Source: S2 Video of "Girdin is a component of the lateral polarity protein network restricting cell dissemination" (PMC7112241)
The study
The authors study the protein Girdin (GIRDIN in humans) in epithelial cells, using Drosophila embryos and human Caco-2 colon carcinoma cells grown in 3D culture, where the cells form multicellular structures called cysts. In the human cells, GIRDIN is depleted with a lentiviral shRNA; control cells carry a scrambled shRNA.

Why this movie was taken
It is one of a set of time-lapse recordings comparing control and GIRDIN knockdown cysts. This one shows a GIRDIN knockdown cyst, grown for 7 days in 2% Geltrex medium before filming. It is a single greyscale panel that appears to be a transmitted-light view, with no fluorescent marker described; it was taken on a Zeiss LSM700 confocal microscope with a 20X objective, at 37°C and 5% CO2. One frame was taken every 20 min for 26 h (79 frames); the yellow clock runs from 00:00 to 26:00 (hours:minutes). No scale bar is shown in the frames. The control is in a separate movie.

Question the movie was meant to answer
How do a GIRDIN knockdown cyst and its cells behave over 26 h?

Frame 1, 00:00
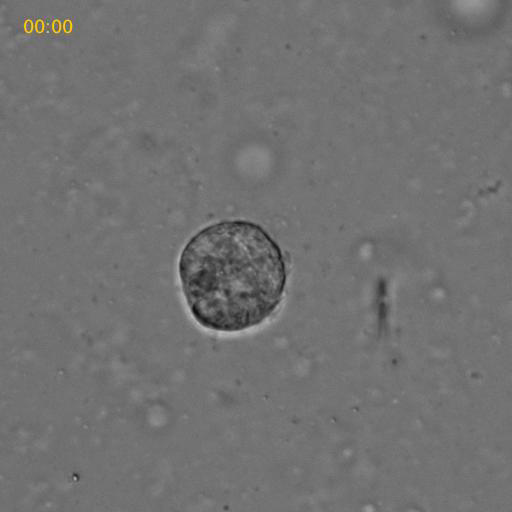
A Caco-2 cyst is a small epithelial organ grown from human colon carcinoma cells. Typically, the cells polarise so that their basal surfaces face the surrounding matrix and their apical surfaces enclose a fluid-filled lumen. E-cadherin junctions, anchored to actin, hold the cells together, while polarity proteins keep the apical and lateral membrane domains distinct. Girdin is an actin-binding protein that associates with cadherin–catenin complexes, and in fly epithelia it links cadherin to the cytoskeleton (work cited in PMC5119889). Depleting it therefore tests whether a cyst can keep its cells cohesive and organised as they divide, push on one another and die over 26 h.

At the start, this knockdown cyst is one compact body. Its smooth, nearly round margin suggests that the outer cells adhere to one another and share tension across the surface. Its interior is mottled right through, with no clear lumen, whereas the wild-type cyst of the same study shows a wide lumen inside a thin wall in the same kind of view. This one is therefore probably filled with cells, or has only small or multiple lumens, though polarity cannot be read without markers. Faint material lies against one flank. A small round body and a dark, elongated one already lie beyond that flank, with a blurred body above the cyst, so not everything outside the cyst will have been shed during filming.

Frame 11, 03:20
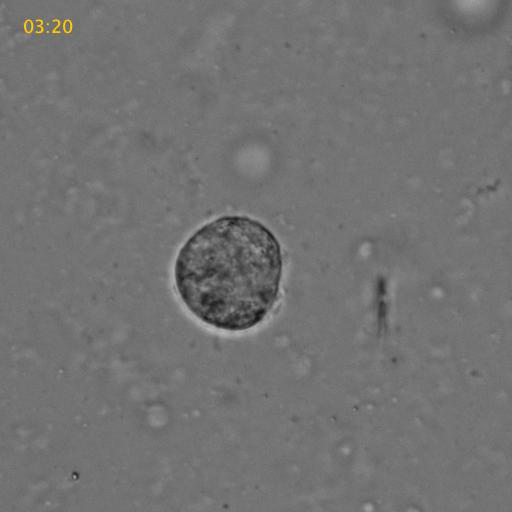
The knockdown cyst stays cohesive over these 3 h 20 min, while its cells keep moving and remodelling inside an intact boundary. The margin changes gently: the flattened lower-left shoulder rounds out while the opposite flank straightens, as small shifts in cortical actomyosin tension and cell packing could produce. Part of the mottled interior also seems to turn slowly as a block, by roughly 30°, carrying a dark patch from the side toward the bottom. Slow rotation of the cyst, driven by cells crawling on the surrounding matrix, would fit, but the patches also change as they move and no single cell can be followed well enough to settle it.

The cyst's size barely changes, so there is no sign of marked lumen swelling or collapse, and no cell leaves. The faint material stays almost in place as the adjacent flank draws back slightly, making attached debris or matrix more likely than an active bleb. So far, reduced GIRDIN is compatible with cohesion.

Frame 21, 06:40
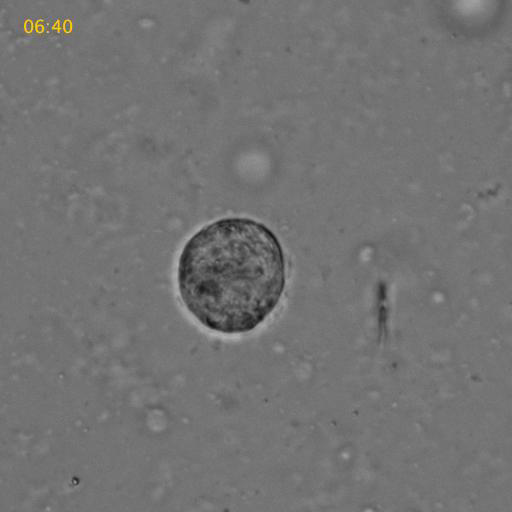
The knockdown cyst holds together for another 3 h 20 min, its cells rearranging inside a boundary that neither leaks cells nor changes much in size. The flank that had straightened bows outward again within about an hour, so its flattening was a passing fluctuation, probably a local shift in cell packing or cortical tension, and the rim still behaves as one mechanically connected surface.

Inside, the mottled pattern now turns back the other way by a similar modest angle, while individual dark patches near the bottom break up and re-form. The cyst therefore seems to rock rather than spin steadily, probably with cells exchanging places or the body tumbling a little out of plane; the match between frames is too loose to separate these. A curved band beneath the upper-right rim could be a stretched outer cell or a layer boundary, but no lumen opens.

The faint material stays beside the same flank while the interior changes, again favouring trapped debris or matrix. No division, death or extrusion can be identified, so any weakness caused by GIRDIN loss has yet to show itself.

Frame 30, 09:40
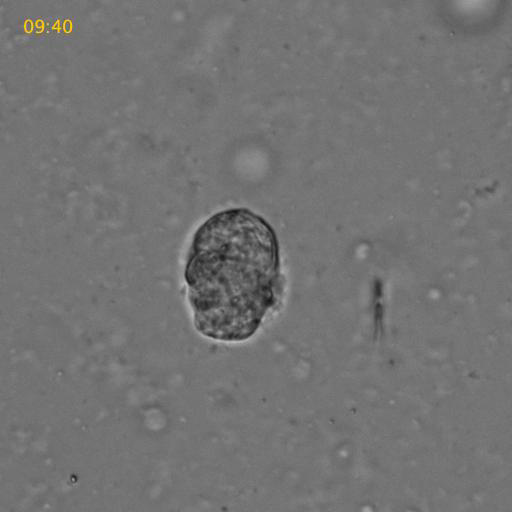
The knockdown cyst suddenly loses its rounded form after more than two hours of the same gentle remodelling. At 09:20 its rim is still continuous, with only a small peak at the top. Twenty minutes later, the body is about a tenth narrower and a tenth longer, clefts divide its left side into lobes, and the right flank has drawn inward.

Growth or division would hardly reshape a whole cyst this fast; a mechanical event fits better. The outline's area is essentially unchanged, so the body was redistributed rather than emptied. That favours uneven actomyosin contraction pulling against weakened junctions, with tumbling of an irregular body as a possible contribution. A leak from a hidden lumen cannot be excluded, but neither a lumen, a breach nor shrinkage is visible. Weaker cadherin–actin coupling after GIRDIN depletion could make such buckling more likely, though one cyst cannot show this.

The material beside the right flank is now more prominent, so some may be freshly expelled contents or a protruding cell. The lobes remain joined: the cyst has deformed, not fragmented.

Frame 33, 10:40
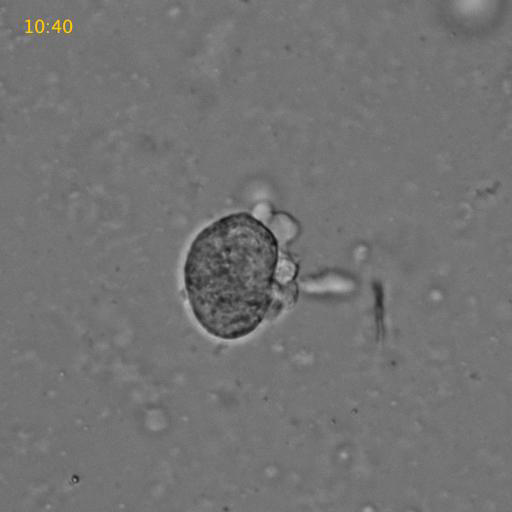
The knockdown cyst recovers a smooth outline while rounded bodies gather outside one flank. Its smooth upper part widens as the cleft shifts toward the bottom; a lower lobe remains pinched off at 10:20, then merges into a continuous oval by 10:40. This rapid recovery makes the 09:40 change look more like a reversible contraction or buckling than lasting mechanical failure, with cortical actomyosin re-tightening the surface.

Faint rounded outlines along the right flank at 10:00 become distinct bodies by 10:20, then a larger cluster reaching the head of the cyst at 10:40. They could be large blebs or cells leaving the epithelium, alive or dying; weakened junction anchoring would favour escape, but no cell can be traced from inside. The blurred body that has hung above the cyst since the start moves in by about a quarter of a cyst diameter in the last 20 min and now lies against the uppermost round bodies, so that part of the gathering need not have come from inside. The elongated object beyond the flank appears within one frame interval, out of focus, so it may be a detached cell, but its origin is unseen.

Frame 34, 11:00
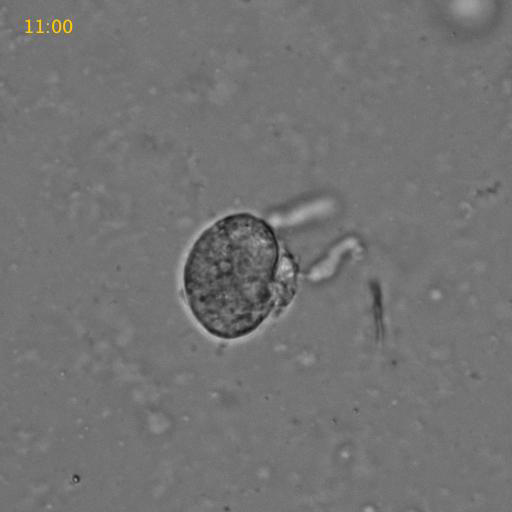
Bodies just outside the knockdown cyst change shape quickly, as detached living cells might, while the main body keeps its smooth, sealed outline. The elongated object beyond the right flank bends within 20 min, and its far end now curves toward the head of the cyst, overlying the small round body that has lain there since the start. A cell steering with its actin cytoskeleton would bend like this, but so could a tethered protrusion or a flexible strand of expelled material.

At the upper flank, the two rounded bodies and the blurred one above them are gone, and a second elongated form points outward from the same place. One of the three probably stretched into this shape, although the switch falls between frames; the others may have left the focal plane or collapsed. Because the blurred body was outside from the beginning, this elongated form may not be a new escape at all. The remaining cluster flattens against the flank.

Weaker cadherin–actin anchoring after GIRDIN loss could let cells detach singly while their neighbours reseal, which would fit the cyst's intact rim, but no cell is seen leaving it.

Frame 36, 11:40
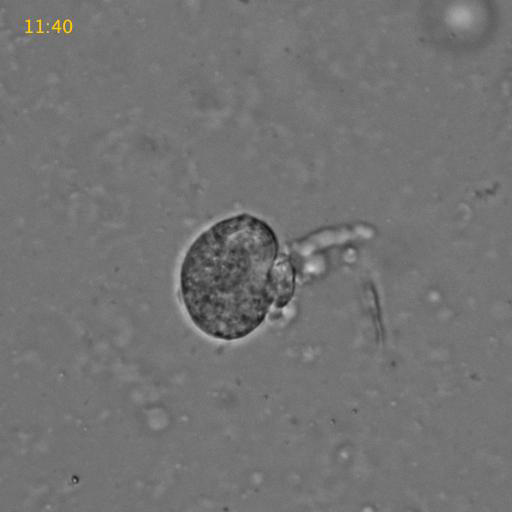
The material outside the knockdown cyst keeps changing shape, but it stays close to the flank while the main body remains sealed. By 11:20 the upper elongated form has curled back toward the head of the cyst, its base still near the rim, while the lower form keeps pointing outward. By 11:40 only one is visible, lumpy along its length, with a bright rounded body beneath it beside the small round body that has been there throughout. The lower form may have rounded up or broken apart as the upper one swung down, but the exchange falls between frames.

Living cells can alternate between long and rounded shapes as cortical actomyosin contracts. Blebbing, dying cells can also become beaded and fragment. With no clear net travel, these could also be tethered protrusions or flexible strands.

The matrix itself may be starting to give. Farther out, the long-standing dark, elongated body begins to tilt, its near end leaning toward the cyst, the small round body edges the same way, and a large out-of-focus body more than three cyst diameters away shifts toward the cyst too. The attached cluster has a smooth, dark outer edge indenting the cyst, with small rounded bodies at its lower end; it may be tightening into a separate lobe, consistent with locally weakened cohesion.

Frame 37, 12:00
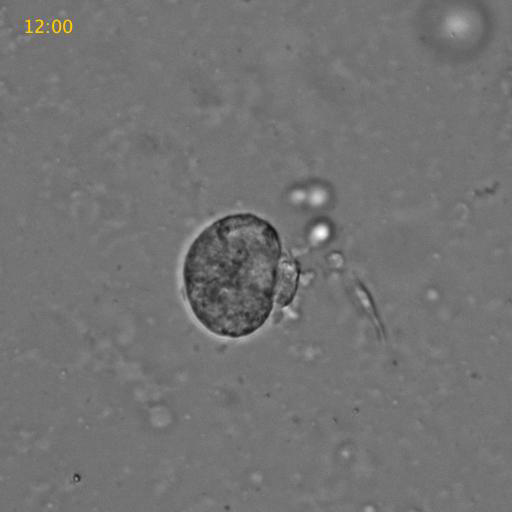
Out-of-focus neighbours swing toward the knockdown cyst within 20 min, as if a layer of matrix were being pulled in. The dark, elongated body that has lain beyond the flank since the start tilts from about 12° to 30° and comes into focus as a spindle with tapered ends and a thicker middle, its near end leaning toward the cyst. The small round body beside it and a large blurred body more than three cyst diameters away move the same way. Several objects moving together suggest traction transmitted through the gel rather than each one crawling; specks in the focal plane hardly move, so only matrix at another depth seems to be displaced. The spindle may be a cell, but the cyst did not release it.

Closer in, the long, lumpy form has gone, and three bright rounded bodies, two of them paired, lie in and above the space it occupied. It may have been a short file of cells that rounded up as contractility rose and adhesion fell, or a dying cell that broke apart. They are out of focus, so some could have drifted in from another depth.

The main body pushes its flank back out, flattening the earlier indentation, while the attached lobe stays behind a distinct seam. Local separation without general breakup would fit weakened cadherin–actin coupling.

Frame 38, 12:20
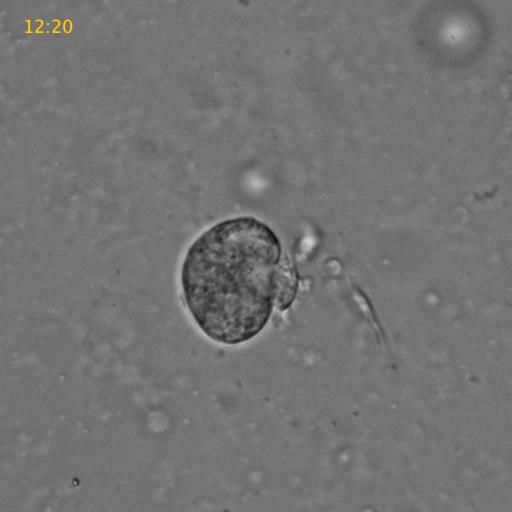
The flank of the knockdown cyst folds where the attached lobe sits. At 12:00 a dark rim separated them along the whole contact; by 12:20 the upper rim curls inward to a sharp notch, and below it the rim fades where a pale zone of the cyst reaches the lobe. The contact may have opened locally, with its contractile edge curling in, or the lobe may be re-fusing with the body. A fold tilted out of focus could look the same. No cells visibly pour out, and the rest of the margin stays smooth, so any loss of cohesion is confined to this flank. Weakened cadherin–actin coupling would favour such a weak spot.

The paired round bodies have gone from their place, and one blurred body now lies above the cyst, close to where a blurred body hung from the start until 10:20. It may be that same body returning after its visit to the rim, or one of the pair carried there. The body nearest the lobe is now elongated. The spindle and its round neighbour have almost stopped swinging, so the pull on the matrix is levelling off.

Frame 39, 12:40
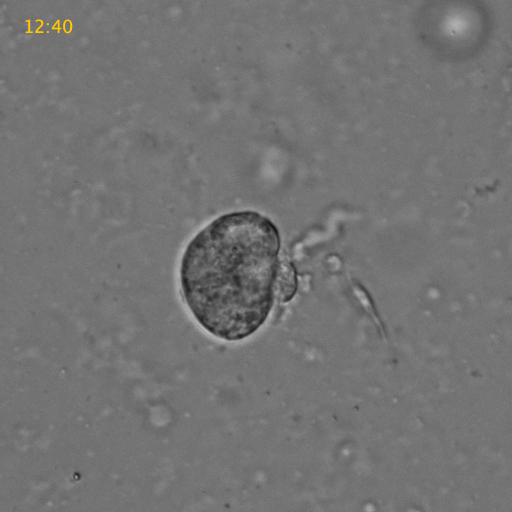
A cell beside the knockdown cyst appears to have stretched out again, which favours a living, contractile cell over a dying one. The compact body next to the lobe is replaced within 20 min by a long, thin form that bends twice. Its near end stays by the lobe and its far end reaches outward. Long, then rounded, then long again since 11:40 would fit cycles of cortical contraction and actin-driven protrusion, with the kinks perhaps following paths of least resistance in the gel. If this is the same cell throughout, the break-up I considered at 12:00 becomes unlikely, but its identity is not continuous between frames.

The main body smooths its flank: the inward-curling notch becomes shallower and a faint edge again separates the cyst from the lobe, which now looks smaller. A transient fold or a quickly resealed weak spot fits best, though slow re-fusion of the lobe remains possible. The spindle stays put, so nearby bodies differ in activity.

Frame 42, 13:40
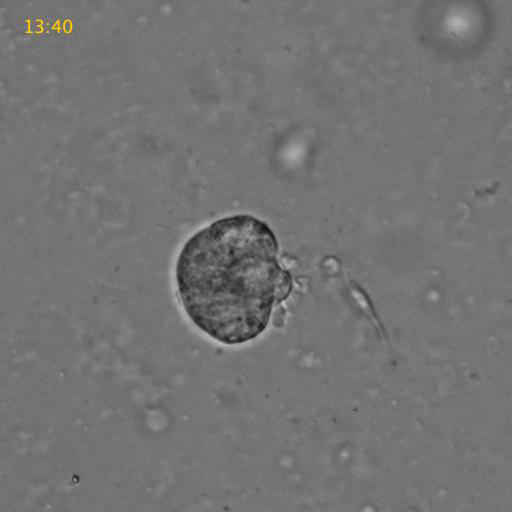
The knockdown cyst appears to be drawing its loose flank back in rather than shedding more cells. The long, kinked form shortens and thickens by 13:00, becomes a wedge near the rim by 13:20, and ends as a small rounded body tucked into the notch above the lobe. This stepwise withdrawal toward the cyst fits an anchored cell or protrusion retracting by actomyosin contraction, but a dying cell or strand collapsing back could look similar, and part may have left focus.

The lobe also shrinks, and its dark outer edge runs more directly into the cyst's flank. It may be re-fusing, although tilting out of plane could look similar. Residual adhesion could permit this despite reduced GIRDIN.

The blurred body above wavers for an hour, with a faint extension toward the cyst at 13:00, then moves away by nearly a third of a cyst diameter between 13:20 and 13:40. Such a fitful course could be bouts of migration or passive movement in soft matrix. The spindle and its round neighbour stay put, so the whole field is not drifting.

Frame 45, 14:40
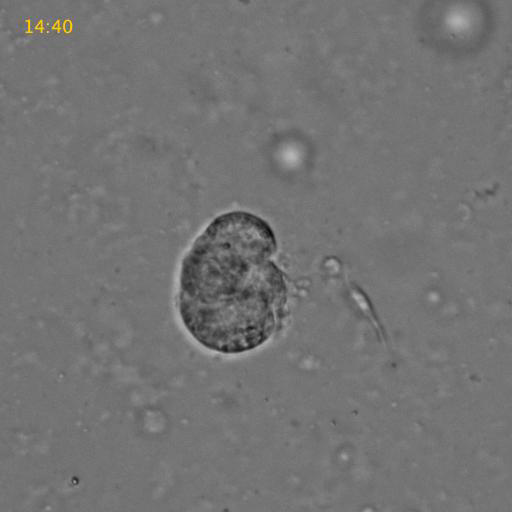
The knockdown cyst flattens its side lobe against the flank, then folds just above it. The lobe's dark outline at 13:40 loses definition by 14:00 and blends into a broader, bulging flank by 14:40. Partial re-fusion would fit, as would rolling out of plane, but a pale seam already marks the lower part of the bulge, so the contact is not fully closed. In the last 20 min the notch above deepens into a cleft, the opposite shoulder flattens and the body lengthens by about a tenth, without splitting. Uneven actomyosin tension across incompletely reinforced junctions could produce such a fold, as could tumbling of an already lobed cyst.

The small bodies along this flank lose their rounded outlines and become fine, irregular fragments. Apoptotic cells or shed blebs breaking up would fit best, which weakens the idea that the body in the notch was a living, retracting cell. The blurred body above has become rounder and stopped moving away, weakening the case for sustained migration. The spindle remains in place.

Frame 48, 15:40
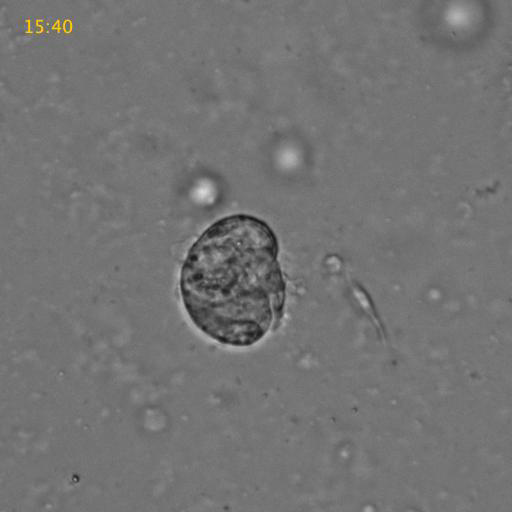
The knockdown cyst unfolds its cleft while probably shedding cells from a second site. By 15:00 the cleft has opened into a shallow dent, so that fold was again reversible, as expected if cortical tension relaxed or the body tumbled. Fine material also appears along the opposite shoulder at 15:00. Then, at 15:20, two touching, out-of-focus bodies lie just above that shoulder, where none was seen before, and by 15:40 only one compact body remains. They may be cells extruded from outside the focal plane, or one cell stretched into a dumbbell that then rounded up; drift from another depth is possible. Weakened cadherin–actin anchoring would favour such loss, yet the rim closes without a visible gap.

On the old flank, the seam brightens and now sets off a thin crescent, probably a flattened cell or the lobe's remnant, so the lobe has flattened against the cyst without fully re-fusing. The spindle and the earlier blurred body hardly move, showing no sign of migration.

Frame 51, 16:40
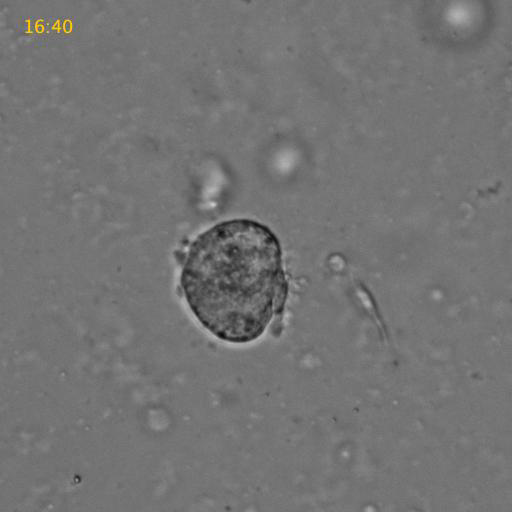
The knockdown cyst folds into two joined lobes and then rounds up again, while more material collects at its second shedding site. A curved internal boundary sharpens by 16:00. By 16:20 the margin pinches inward where this boundary meets the left shoulder, but by 16:40 the dent has smoothed, the boundary has faded and the body is shorter. Uneven actomyosin tension between two cell groups could cause this, as could a hidden lumen edge moving through focus. The recovery again shows that the cells remain mechanically coupled despite reduced GIRDIN.

Against that shoulder, a pale, bleb-like body at 16:00 gives way to dark, irregular clumps, fitting a dying extruded cell or collapsing blebs. The compact body above separates into several parts, then becomes a lumpy column. Fragmentation is plausible, but my reading of a single body at 15:40 may have missed cells stacked in depth. The flank crescent persists, and the spindle stays put.

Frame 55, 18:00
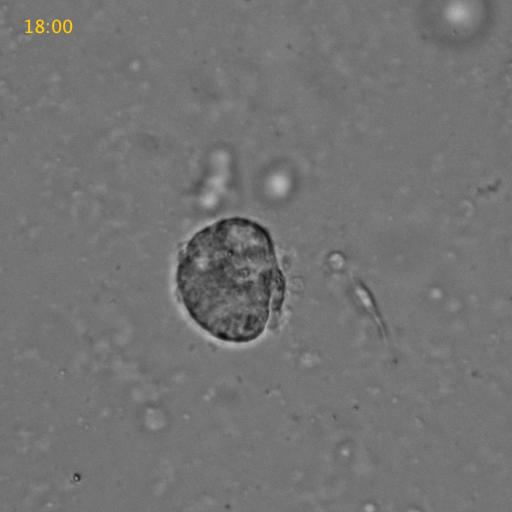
The knockdown cyst stays sealed and nearly constant in size while its loose flank fails to reintegrate. The bright seam beneath the crescent persists throughout and is crisper by 18:00, fitting a flattened cell or cell group that remains attached but is not drawn back into the rim. Reduced cadherin–actin coupling could leave it in this half-joined state. Inside, pale patches develop in the upper half and a small ring becomes distinct from about 17:20 to 18:00; a vacuole, a dying cell or a tiny lumen could each produce it.

The lumpy column separates into three bodies at 17:20, appears as two at 17:40 and forms a chain of three at 18:00. This reversible regrouping favours several loosely associated cells over progressive fragmentation. The neighbouring blurred body, still until 17:40, then shifts toward the cyst while the spindle stays put, so stage drift is not the cause; a brief bout of migration or a tug through the gel could be. The clumps on the opposite shoulder shrink, probably by dispersing or breaking down.

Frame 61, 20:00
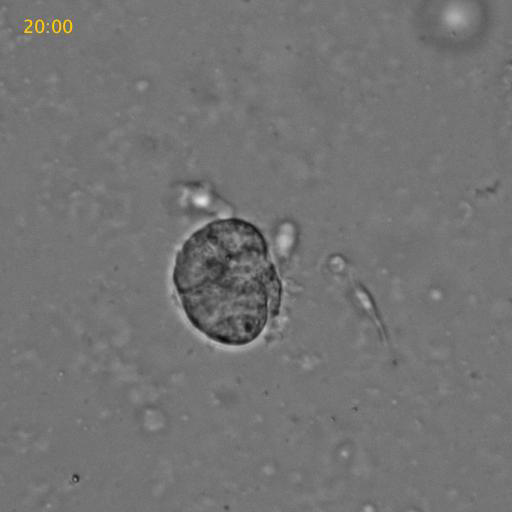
A cell outside the knockdown cyst is probably crawling back toward it. The blurred body that had moved away earlier now approaches over the full two hours, covering about half a cyst diameter. It lengthens along its path from 18:20 and sharpens as it nears the upper right flank, so it is also rising or sinking into focus. The spindle stays put and the neighbouring group goes its own way, so drift is unlikely; active motility fits best, though a local tug through the gel remains possible. My 15:40 remark that it showed no migration held only for that pause.

The loose group merges into one body at 18:40, splits at 19:00 and becomes a knobbly cluster by 19:40, with a tail reaching the cyst's top at 20:00. Contractile, weakly adhering cells could do this; blebbing could add the smaller knobs.

The cyst stays sealed, its crescent still half-joined. Internal boundaries sharpen and a dark spot condenses near the base, perhaps a dying or dividing cell. Cohesion loss remains confined to individual cells.

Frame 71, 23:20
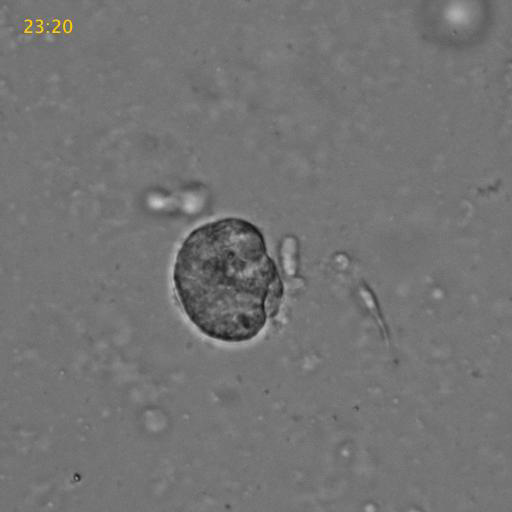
The cell that approached the knockdown cyst stops just short of rejoining it, then stretches and shortens twice beside the flank. It lengthens by about 40% at 21:20, shrinks to roughly half that by 21:40, extends again into a thin rod about twice its usual length at 22:40, and is compact once more by 23:00. Over the same time it slides slightly down the flank, with a narrow gap still visible. Two reversible cycles fit a living cell alternating protrusion with actomyosin contraction, though a change in tilt could add to them. Why it does not re-adhere is unknown; matrix between them or weakened junction assembly are both possible.

The group above loses its tail to the cyst by 20:40, separates and regroups, and ends as a joined pair, again favouring loosely adherent cells.

The main body stays sealed. The crescent rounds into a shorter bulge as a notch forms above it; its upper part merges with the flank while a seam persists below, suggesting partial reintegration or rolling. The dark spot near the base persists, so my suggestion of division at 20:00 now looks less likely than a dying cell or trapped debris.

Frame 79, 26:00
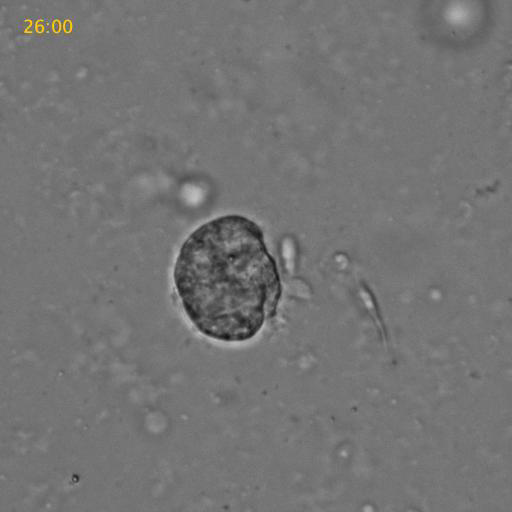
The knockdown cyst ends the recording as a single sealed body that has neither grown obviously nor broken up, while its loose flank settles back without fully rejoining. The notch above the crescent flattens by about 24:40 and its outer edge runs almost smoothly into the rim, but a seam remains at the lower end. Residual adhesion and cortical tension could pull it flush while weakened cadherin–actin coupling leaves the contact incomplete. Small ring-like bodies gather just below the crescent's lower tip between about 24:00 and 25:40, probably blebs or fragments coming from this half-joined edge.

The rod-shaped cell stops moving and stretching beside the flank. Just below it, a small pale knob swells into a broad, faint body, perhaps a bleb from a dying cell or a cell coming into focus. The group above strings into a beaded chain at 23:40, regroups, then separates into one bright body and dimmer ones leaving focus, so its cells or fragments remain only loosely attached.

The dark basal spot loses its identity after 24:20, weakening my trapped-debris reading. Overall, detachment stays local; linking it to GIRDIN loss requires comparison with control cysts.

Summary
A Caco-2 cyst stays whole because cadherin junctions, coupled to actin, share contractile tension between its cells. With GIRDIN reduced, this cyst nevertheless remodelled gently as a round, sealed body until 09:20, its interior rocking slowly. At 09:40 it abruptly folded and narrowed without measurable loss of outline area. By 10:40 its rim was smooth again, but the body was oval, and it never regained its initial roundness.

Rounded bodies gathered on one flank from 10:00 and were probably cells or large blebs leaving the cyst. Bodies beside them lengthened, rounded or fragmented until about 14:40. A side lobe shrank to a half-joined crescent, while further bodies appeared at the opposite shoulder from 15:00. One outside body returned from 18:00 to 20:00, stopped short of re-adhering, then stretched and shortened twice. The main body neither split nor grew greatly by 26:00.

The spindle, its round neighbour and a blurred body above the cyst were already present at 00:00, so the cyst did not release them during filming.

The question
This knockdown cyst remained largely cohesive, but it underwent reversible folding, lasting elongation and repeated, probable local loss of cells or cell fragments. The movie answers the question partly. Comparing 00:00 with 10:40 shows the new oval shape and the bodies along the flank; 12:40 shows the attached lobe and the long, kinked form; 16:40 shows material at two sites; and 26:00 shows the sealed body with its seamed crescent. No outside body can be followed continuously from inside the rim, and transmitted light reports neither polarity nor viability. Some outside bodies may have entered from another depth.

The study's wild-type cyst, filmed at the same interval, kept a wide lumen inside a distinct wall and stayed round; this knockdown cyst showed no such lumen. Yet similar elongated, shape-changing bodies appeared briefly beside the wild-type rim from about 24:00, so their presence alone is not a sign of GIRDIN loss; how early, how many and how lasting may be. Two other knockdown cysts in the set went further, one extruding a whole cell cluster and one coming apart, which supports weakened cohesion. Attribution still needs scrambled-shRNA cysts and more replicates.

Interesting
Between 10:40 and 12:20 the spindle tilts from about 3° to 33° and its round neighbour shifts toward the cyst by roughly a quarter of a cyst diameter, while a large blurred body more than three diameters away also moves toward it. All three partly relax later, and specks in the focal plane hardly move. Traction on a layer of matrix at another depth would explain this. Confidence is moderate; beads at several depths and myosin inhibition would test it.

The cyst's sudden folding at 09:40 precedes both the conspicuous cluster and the matrix shift, and leaves the cyst elongated. A contractile burst could link all three; a lumen leak is less likely because the outline area did not fall and no lumen was visible. The sequence is clear, but the cause is uncertain; imaging myosin, E-cadherin and a lumen dye in 3D would separate them.

The crescent stays attached but seamed for hours, and the returning body stops beside it. Together they suggest that contact may not ensure reintegration, perhaps because junctions mature poorly or matrix intervenes. Confidence is low; mosaic labelling, junction and matrix markers, a death reporter and GIRDIN rescue would test it.

